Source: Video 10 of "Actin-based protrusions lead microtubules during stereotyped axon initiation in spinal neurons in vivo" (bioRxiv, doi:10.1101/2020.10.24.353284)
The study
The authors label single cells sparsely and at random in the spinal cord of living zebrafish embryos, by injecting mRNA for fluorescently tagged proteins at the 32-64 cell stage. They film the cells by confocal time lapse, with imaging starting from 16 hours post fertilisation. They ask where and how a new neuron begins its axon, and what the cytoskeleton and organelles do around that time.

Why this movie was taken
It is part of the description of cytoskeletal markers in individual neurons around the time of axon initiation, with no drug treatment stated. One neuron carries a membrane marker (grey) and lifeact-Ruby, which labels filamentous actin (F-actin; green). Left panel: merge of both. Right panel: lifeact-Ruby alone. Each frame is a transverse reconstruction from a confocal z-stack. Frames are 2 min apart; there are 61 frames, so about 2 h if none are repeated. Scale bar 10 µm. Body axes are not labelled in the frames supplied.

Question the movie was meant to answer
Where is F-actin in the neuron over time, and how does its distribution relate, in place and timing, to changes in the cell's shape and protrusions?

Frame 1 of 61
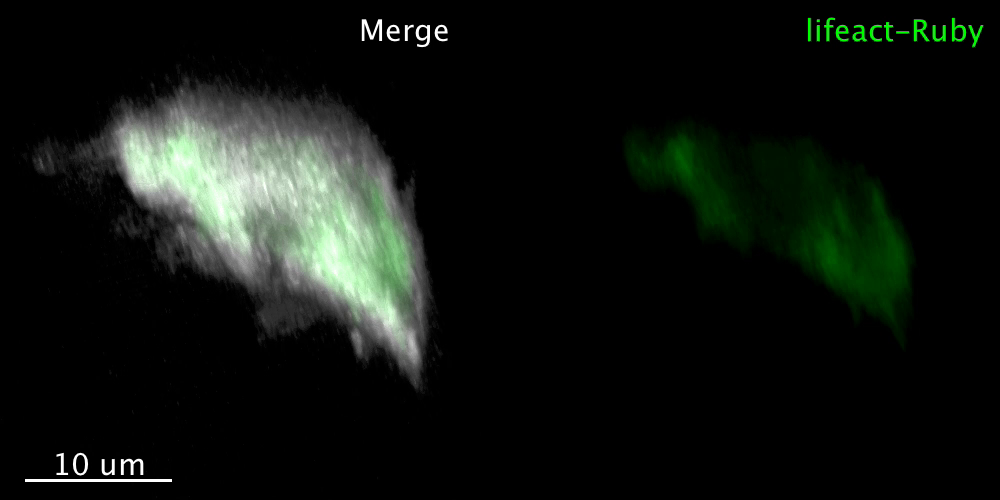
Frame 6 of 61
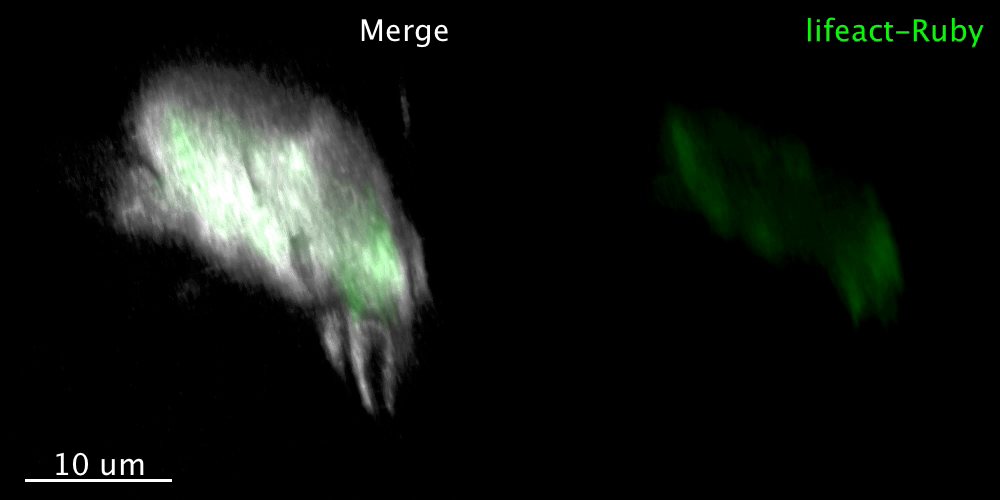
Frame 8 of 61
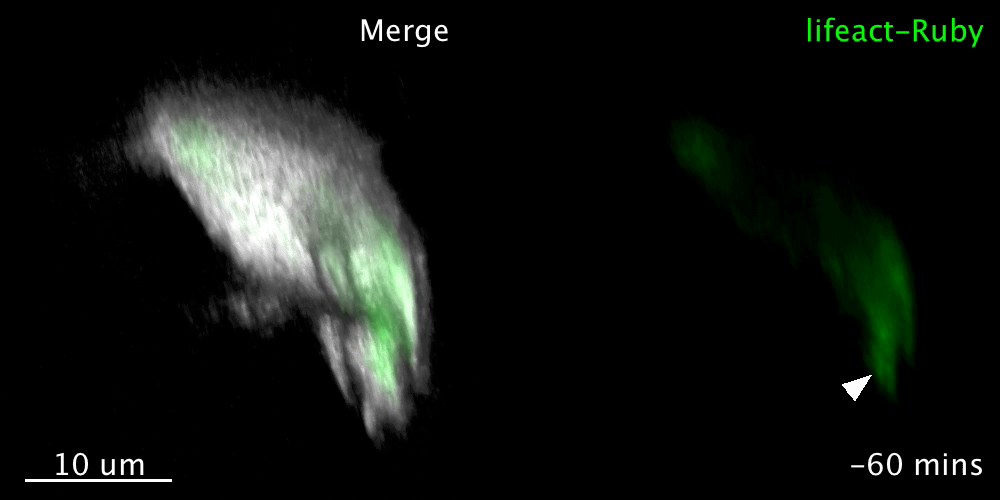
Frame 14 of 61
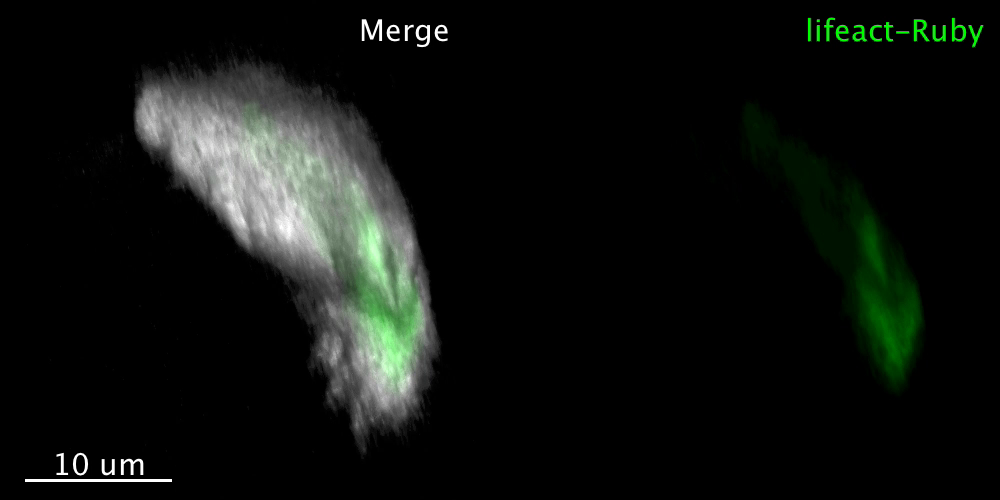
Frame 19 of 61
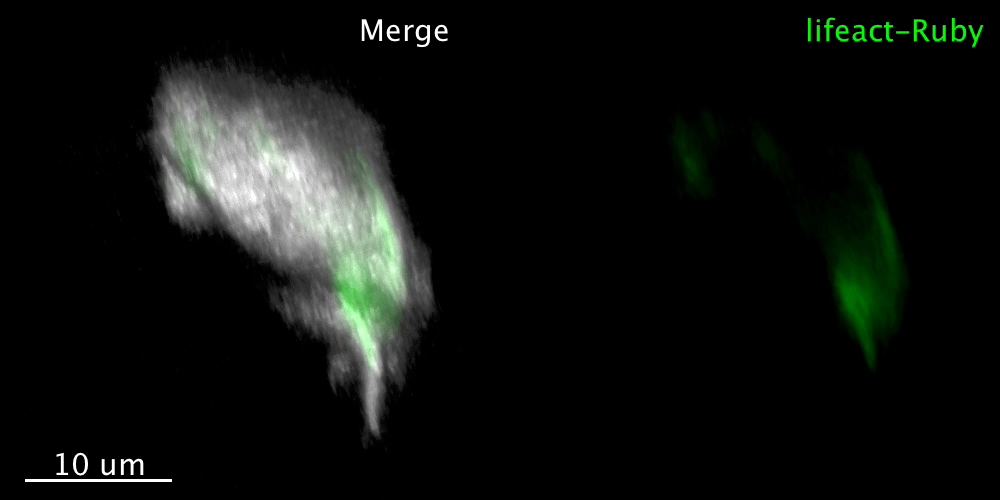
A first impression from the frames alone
Axon initiation appears as damping of tip excursions, not as added length. Seen: before the marked zero, the membrane tip swings through about 5 µm (far out in frames 8-14, 19 and 35, well back in frames 25 and 31). From frame 40 onward it stays within roughly 2 µm in the sampled frames, although F-actin fronts and side lobes still change. These are estimates by eye from the contact sheets. The greatest reach belongs to the exploratory period, so the lasting process is shorter than many failed protrusions. Inference: initiation may be a change from high-amplitude search to a stabilised site, perhaps by adhesion or by an actin core resisting retraction. The notes mention endurance but not the loss of variance, which could give an objective initiation time.

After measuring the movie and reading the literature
New axon's tip swings less once established
In one zebrafish spinal neuron (1 of 1 cells that could be tested), the tip of the future axon swings about half as much once the axon is established, which the authors already describe as a stable, paused stage; the process does not clearly stop lengthening, and the cause was not tested.

What could not be tested comes first: there is one neuron at 2-min sampling, in one projection, with a time zero the authors chose by persistence. No mechanism was measured.

A newborn spinal neuron pushes out and withdraws protrusions before one persists as its axon. The first reader saw the tip swing widely before the authors' zero and little afterwards, and proposed that initiation is damping of search rather than added length.

In this cell (1 of 1 testable) the swing is real. With held frames removed, tip SD falls from 1.41 to 0.69 µm and range from 5.6 to 2.4 µm, in the same direction in 12 of 12 tip definitions. Dimming to the final brightness changes nothing. The evidence is modest: four far excursions, AR(1) p 0.008-0.060, circular-shift p 0.05-0.11, and no significant change in step size (p = 0.12).

The proposed meaning is weaker. The apical extreme also quiets (1.83 to 0.76 µm), so a change confined to the axon site is not shown. Nor is cell-wide calming: regional turnover falls late or not at all, and three ventral sectors show no damping. 'Not added length' fails at two of three base definitions. Below the 8 µm wide level the process grows from 6.7 to 11.0 µm, and below 6 µm from 5.6 to 7.4, because the cell body's edge withdraws; below 10 µm the change is slight (10.6 to 11.6). Length variability rises at 6 and 8 µm. The change point shifts from about -4 to +14 min with tip definition, so it gives no objective start time.

The source already reports the core: transient protrusions, then a stable nascent axon that barely grows for about 30 minutes. Figure 4G draws tip position through these phases for one lifeact neuron, which I could not confirm to be this one. In the ten plotted cells, pre-zero length exceeds the zero value in 3 of 10 and is the greatest length in 0 of 10, so the reader's 'lasting process is shorter' does not generalise. Variance could not be tested in 5 of 5 other movies. The published version says the same, and exit from a fluctuating state is described in cortical neurons.

Verdict: observation confirmed in one cell, interpretation partly supported, core already in the source. The base retreat is a lead from one cell; existing 3D stacks of the plotted cells could test it by tracking base and tip separately against the basal surface.

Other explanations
1. Local switch at the axon site (adhesion or actin core resisting retraction), about 13%. For: no far excursion after zero; lifeact confined near the tip. Against: apical extreme quiets too; change point depends on tip definition. Mechanism untested.
2. Chance from few slow excursions in one cell, about 12%. For: four far excursions; step test p = 0.12; circular shift p 0.05-0.11. Against: 12 of 12 settings agree.
3. Projection or drift, about 4%. Movement in depth is invisible. Against drift: stable basal edge; centroid-relative SD also falls.
4. Bleaching or thresholding, about 1%. Against: relative thresholds and dimming leave the ratio unchanged.
5. Selection of zero by persistence: adds to any of these and cannot be separated in this movie.

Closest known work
Nearest, opened: PMC9638849, the published version. Same: unstable early filopodia, then a 'much larger and more stable' protrusion whose growth often pauses 20-30 min; Figure EV1 legend gives two phases in ten cells. Left as new: only the 2-min tip SD in one cell and the one-cell base retreat.
PMC13538037 (opened): cortical neurons oscillate by extension and retraction before polarising, then the axon extends persistently. Same: leaving a fluctuating state. Differs: several neurites; axon grows rather than pauses.
PMC9635824 (opened): fluctuating state before axon formation, microtubule density cycles reduced in the axon. Differs: culture and slices, microtubules.
PMC4805541 and PMC6584357: abstracts only.

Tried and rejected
First tip track clipped at 29.9 µm by my own mask; redone uncropped. Bleaching, rejected. Drift, rejected. Sector radii: unreliable across the concave ventral edge, but reported because they go partly against damping. Change point as an objective start time: depends on tip definition, rejected. Cell-wide quieting: proposed from the apical extreme, then narrowed because regional turnover does not support it. Variance in other movies: sampling too coarse.

